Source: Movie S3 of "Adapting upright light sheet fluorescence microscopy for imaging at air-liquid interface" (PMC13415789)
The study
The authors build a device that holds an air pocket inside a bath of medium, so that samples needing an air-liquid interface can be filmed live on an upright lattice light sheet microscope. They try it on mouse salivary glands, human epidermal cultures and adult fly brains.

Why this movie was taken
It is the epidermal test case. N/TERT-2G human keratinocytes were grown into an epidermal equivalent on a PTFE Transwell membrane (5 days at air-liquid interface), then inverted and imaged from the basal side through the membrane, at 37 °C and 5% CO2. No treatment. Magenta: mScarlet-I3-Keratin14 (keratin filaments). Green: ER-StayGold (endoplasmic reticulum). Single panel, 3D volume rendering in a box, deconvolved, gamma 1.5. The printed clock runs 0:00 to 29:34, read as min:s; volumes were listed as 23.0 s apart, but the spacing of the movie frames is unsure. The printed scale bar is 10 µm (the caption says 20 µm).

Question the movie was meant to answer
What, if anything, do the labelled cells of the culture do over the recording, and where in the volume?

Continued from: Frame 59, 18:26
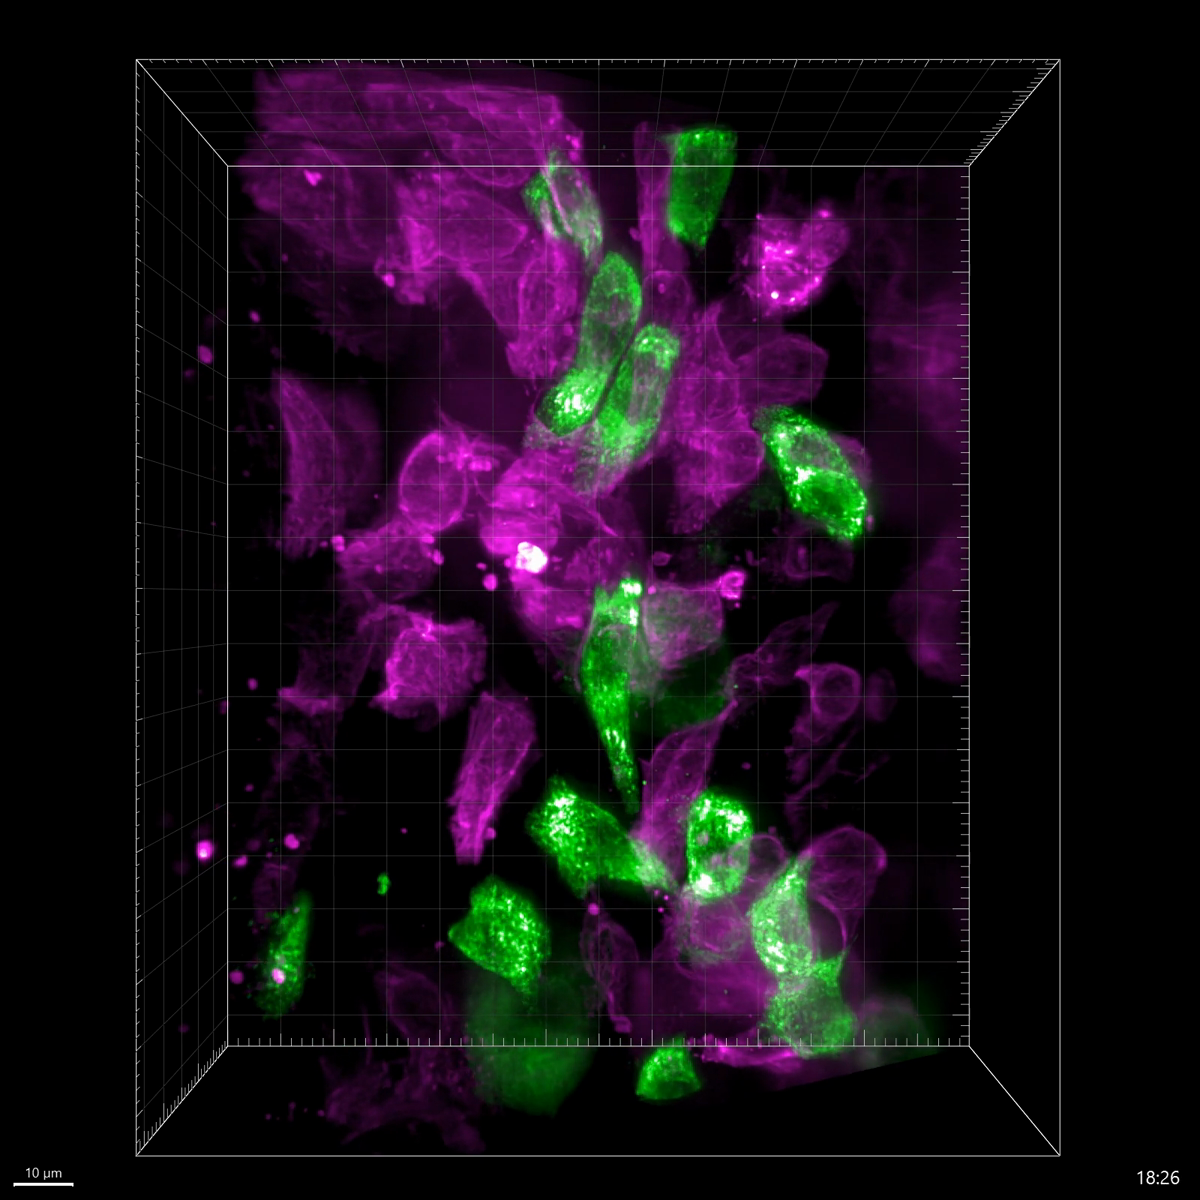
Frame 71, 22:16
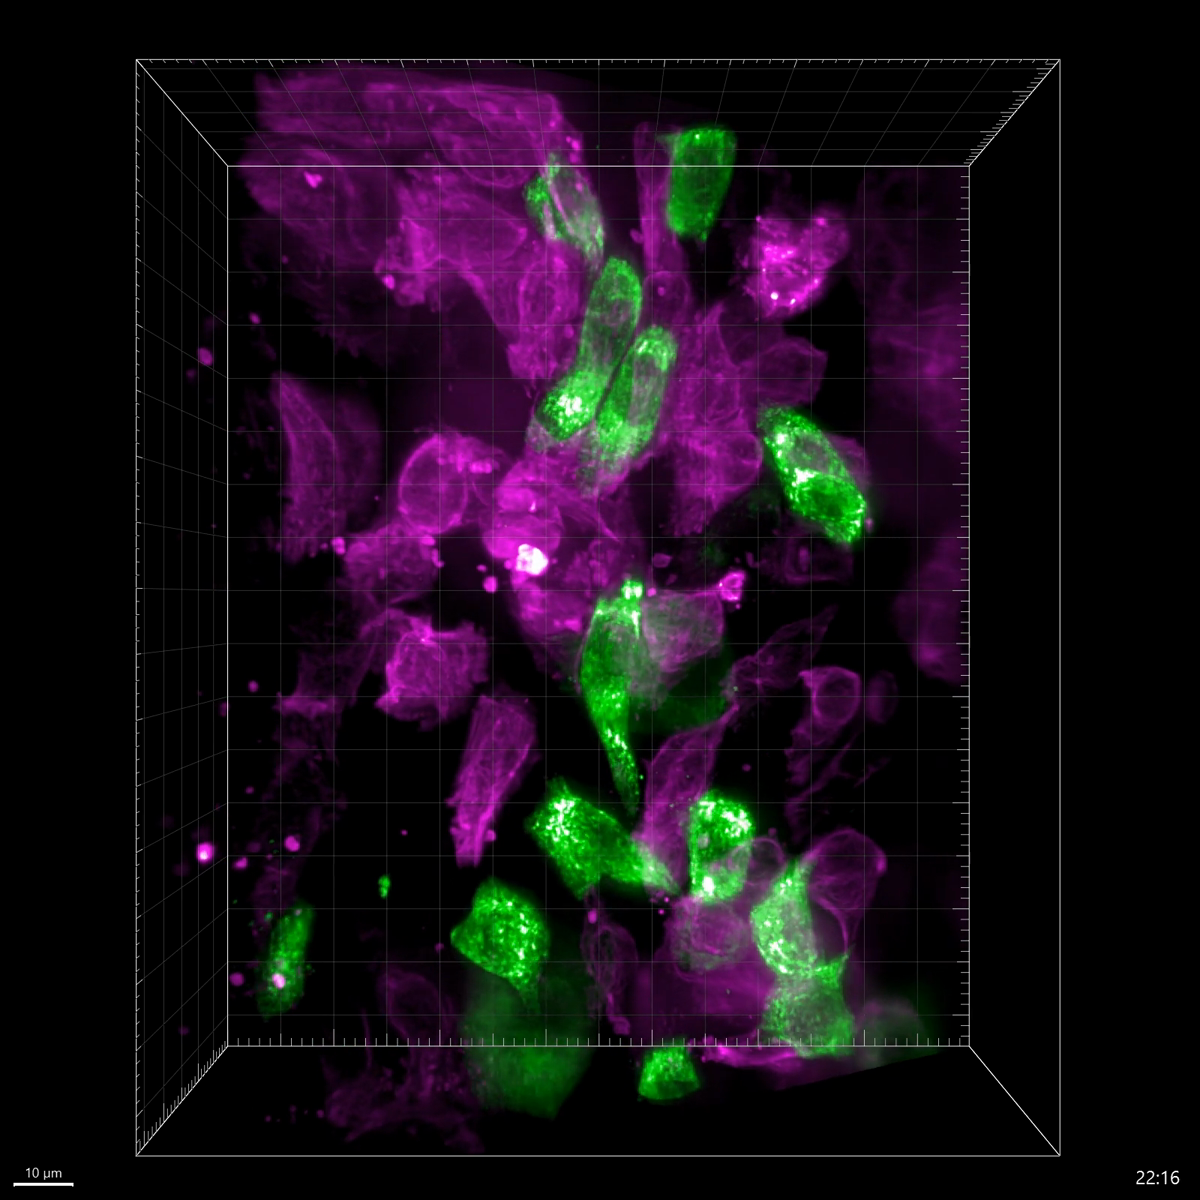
The edge keratinocyte stops shortening and instead moves as a whole: both ends of its ER-StayGold outline shift by about 1.3 µm toward the end nearer the K14 body, and the body shifts the same way by nearly 1 µm. Its length barely changes, while loose fragments nearby move only about 0.3 µm. The body is therefore largely carried along with its cell, which fits attachment or uptake, though it proves neither. Slow repositioning of the cell or a local tilt could cause the shift.

Beyond the elongated cell's blunt end lie two ER-labelled keratinocytes side by side. In one of these, the tapered base rounds into a broad, blunt lobe beside its neighbour. Loss of a pointed protrusion, or spreading of ER-rich cytoplasm into the base, could produce this.

In the elongated cell, the corner opposite the knob recedes further into a slope, and dense ER collects below the knob. The knob has lasted more than ten minutes, which argues against a typical bleb, since those usually retract within 1 to 2 minutes [PMC4632591]. A retained protrusion fits better. The tail's ER streaks break into scattered patches, but its tip holds.

The far-end ER-labelled cell loses about another micrometre, and no division is visible.

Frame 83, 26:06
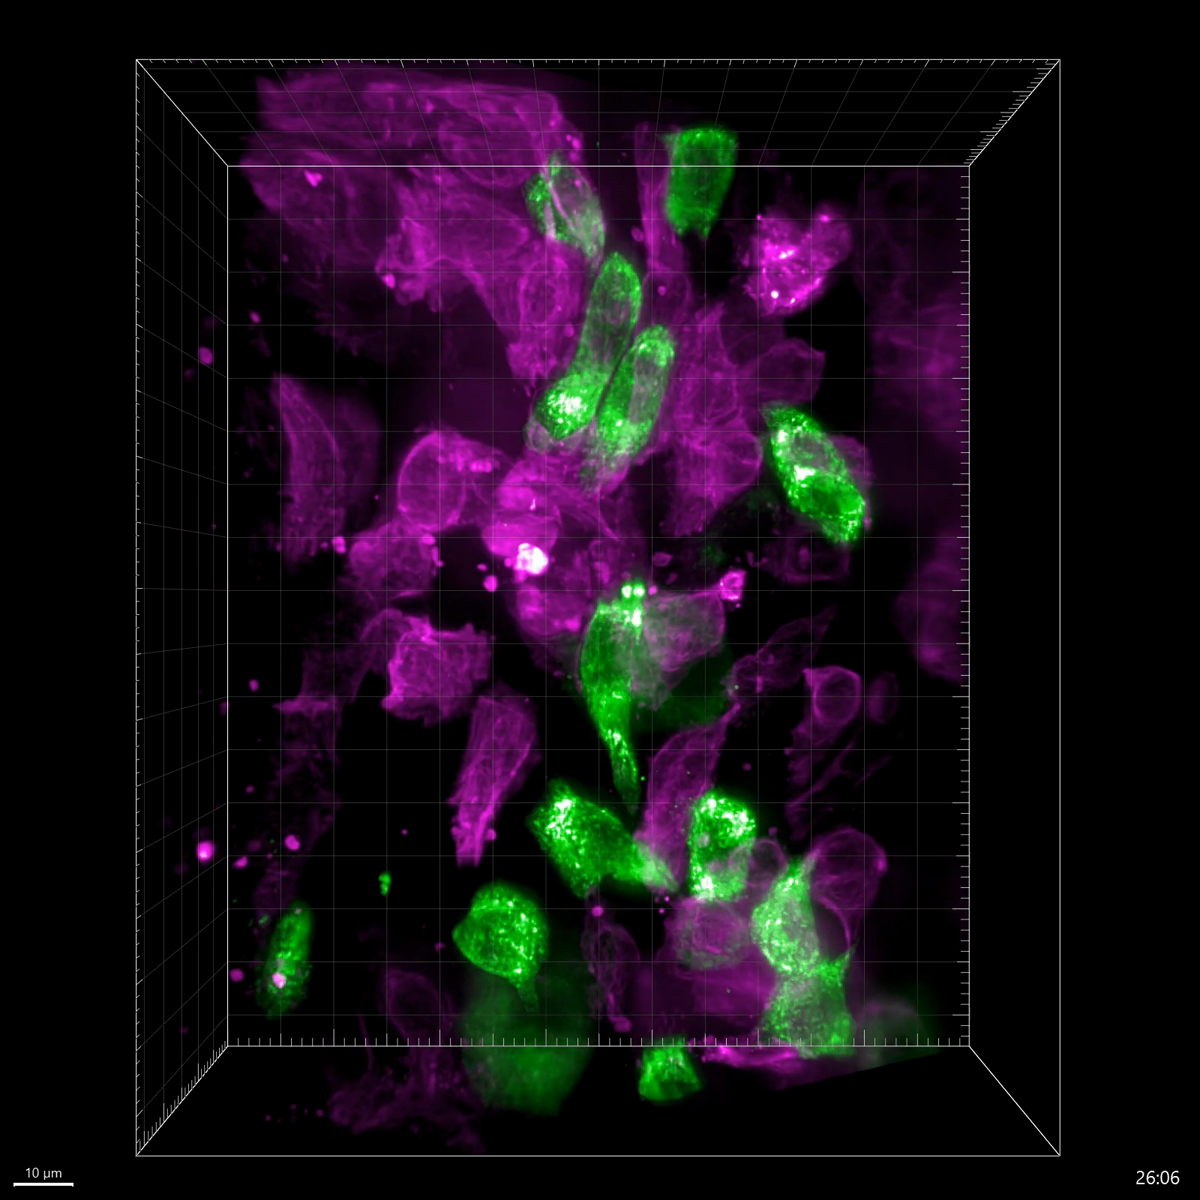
The edge keratinocyte is now quiet: both ends of its ER-StayGold outline hold, and the K14 body stays near its middle. Its earlier shortening and shift were therefore episodes, which fits a temporary contraction or ER withdrawal better than steady detachment.

The angular ER-labelled cell nearest that edge cell becomes rounder. Its lobe has already shortened, and now its pointed corner smooths into a rounded shoulder, while a taper on the other side persists. Loss of protrusions or rising cortical tension could explain this; mitotic rounding is unsupported because the cell stays asymmetric and no chromosomes can be seen without a DNA marker.

In the paired ER-labelled cells, the blunted base of one spreads a little further as the base of the other narrows beside it, so the two may be trading space. The far-end ER-labelled cell shortens again and its inner end turns ragged, and the round K14 cell's arm is shorter still.

In the elongated cell, the knob persists as a pair of bright ER-rich spots. ER also gathers where the body meets the tail, whose tip holds, so internal redistribution continues without travel. The rounded cell's ER regroups without a clear shift between its ends. No division or extrusion is visible.

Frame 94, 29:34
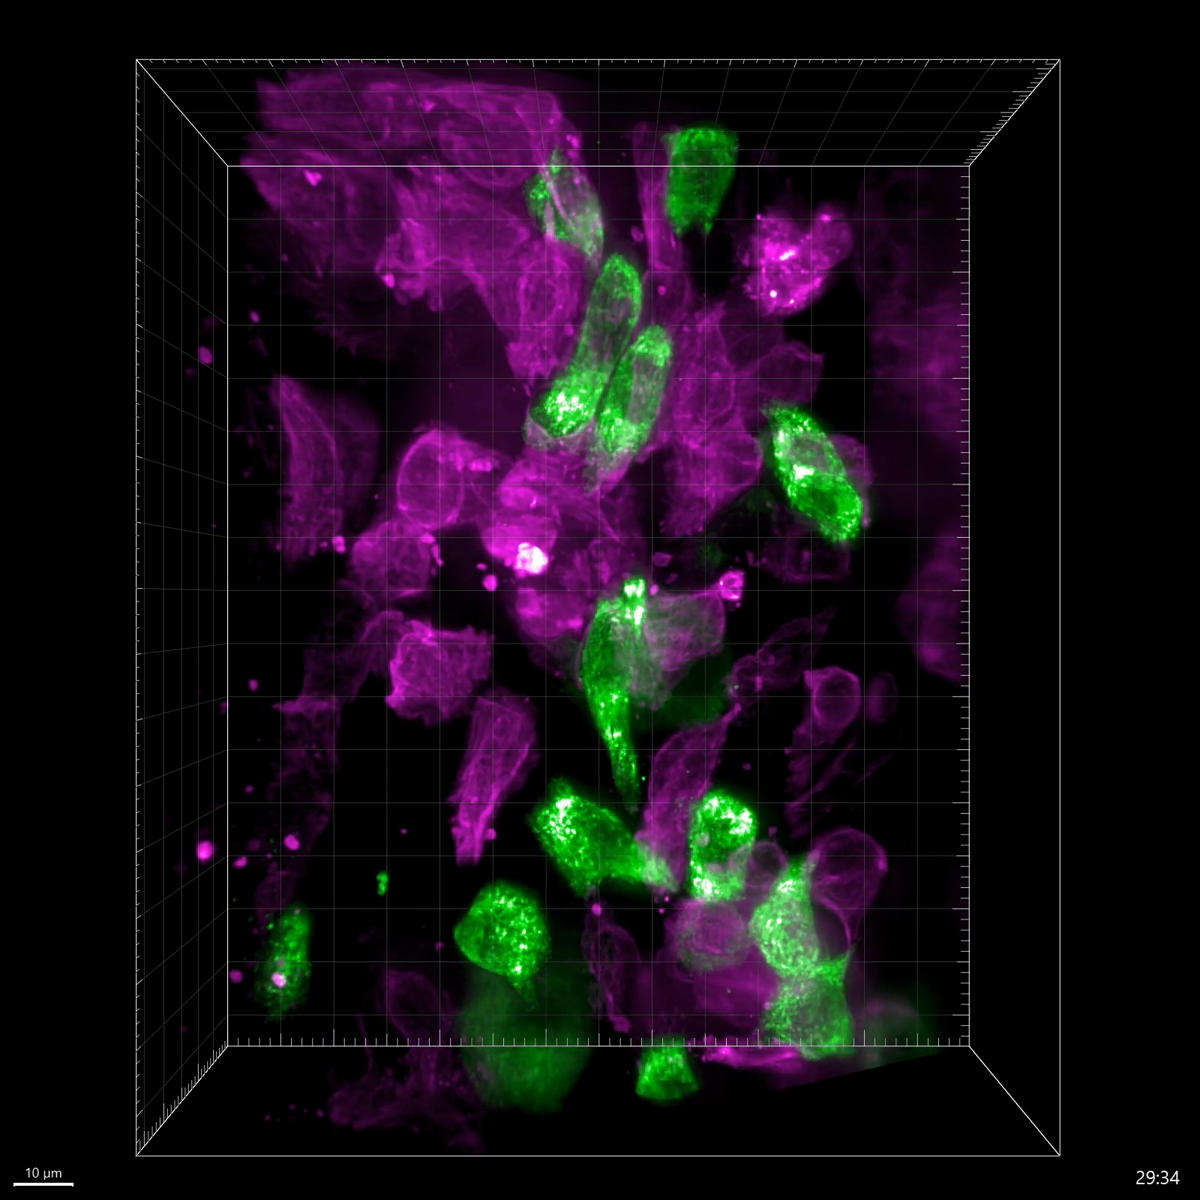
The elongated keratinocyte keeps reshaping its blunt end without travelling. Its knob still holds two ER-rich spots side by side, one now stretched away from the cell body, and a separate dense ER patch lies below them, so the knob sits on a narrower neck above a sloping shoulder. This fits the cell body drawing back around a retained protrusion better than a bleb, though an actin or membrane marker would be needed to tell. ER patches in the tail shift while its tip holds.

The edge keratinocyte stays short with its K14 body still near the middle, so neither the contraction nor the transport resumes. The angular cell keeps its remaining taper and becomes only slightly smoother, which again gives no support to mitotic rounding. The base of one paired ER-labelled cell stays broad while its neighbour's narrows further. The round K14 cell's arm is now a stub.

Over half an hour, then, the visible activity is ER rearrangement and slow withdrawal of protrusions in several cells, K14-labelled ones included. Most cells keep their neighbours and main K14 layout, with no visible division or extrusion, consistent with a junction-anchored tissue whose turnover is probably slower than this recording.

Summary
Keratinocytes in an epidermal equivalent hold together through K14 filaments and junctions while their ER is reshaped along the cytoskeleton. Here most labelled cells kept their neighbours for 29:34, under a common drift of about 1.5 to 2 µm, mostly in the first half. ER patches regrouped throughout. The commonest shape change was slow withdrawal of protrusions, seen in cells with either label from the first minutes. The far-end ER-labelled cell lost about 5 µm, an elongated K14 cell 5 to 6 µm, a round K14 cell's arm about 4 µm and the angular ER-labelled cell's lobe about 3 µm. The elongated central cell formed an ER-rich knob by 10:45 while the rest of its blunt end sloped away and its tail stayed put. In the edge cell, a K14 body ran about 2.5 µm inward by 14:35 and stopped; the cell shortened at one end by 18:26, then shifted with the body by 22:16. One of two paired ER-labelled cells exchanged its tapered base for a broad, blunt one between 18:26 and 22:16. No division or extrusion was visible.

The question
Partly answered. Labelled cells rearrange ER and change shape locally, while most keep their places. Frames 0:00, 14:35 and 29:34 show the far-end cell, the elongated K14 cell and the angular cell drawing in, and the knob forming; 18:26 and 22:16 show the paired cell blunting. These changes are scattered through the view, not confined to one region.

Movie S4 shows the paired cells with its own scale bar and agrees with the printed 10 µm bar here, so the distances stand, apart from small perspective error. The edge cell lies at the volume boundary: its ER area and brightness grew in the first minutes, probably because drift carried it into view. A fixed-view rendering cannot assign events to basal or suprabasal layers. Unlabelled cells are invisible, the recording is short for epidermal turnover, and there is no comparison without the air interface.

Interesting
1. Several separate cells withdraw protrusions in the same half hour. It could be ordinary fluctuation, or a shared response to inversion, handling or light. I am confident of the withdrawal, not its cause; for the ER-labelled cells, ER leaving the tip could look the same. A membrane marker, lower light dose, a longer wait before imaging and myosin inhibition would separate these.

2. In the paired ER-labelled cells, one base broadens while the other narrows. Movie S4 follows them to 45:17, when the second has drawn out into a thin tail. One cell may be spreading as its neighbour retracts, or the second may be detaching. I am confident of the shapes; basal adhesion and membrane markers would test the cause.

3. A ring-like K14 outline beside the granular far-end K14 cell is lost by 6:55, faster than the general fading. The granular cell also loses bright puncta, but K14 signal elsewhere fades by comparable amounts, so bleaching may account for much of that. The lost outline could mean collapse or movement out of the layer. Confidence is low to moderate; a death reporter and depth slices would help.

4. The edge cell's K14 body runs inward, stops, and is later carried with its cell. It could be engulfed debris or a keratin aggregate moved by actomyosin, as mutant K14 granules are in another epithelial line [PMC7840912]. I am confident of the run, unsure it is inside. Depth slices, a lysosome marker and actin or microtubule disruption would test this.

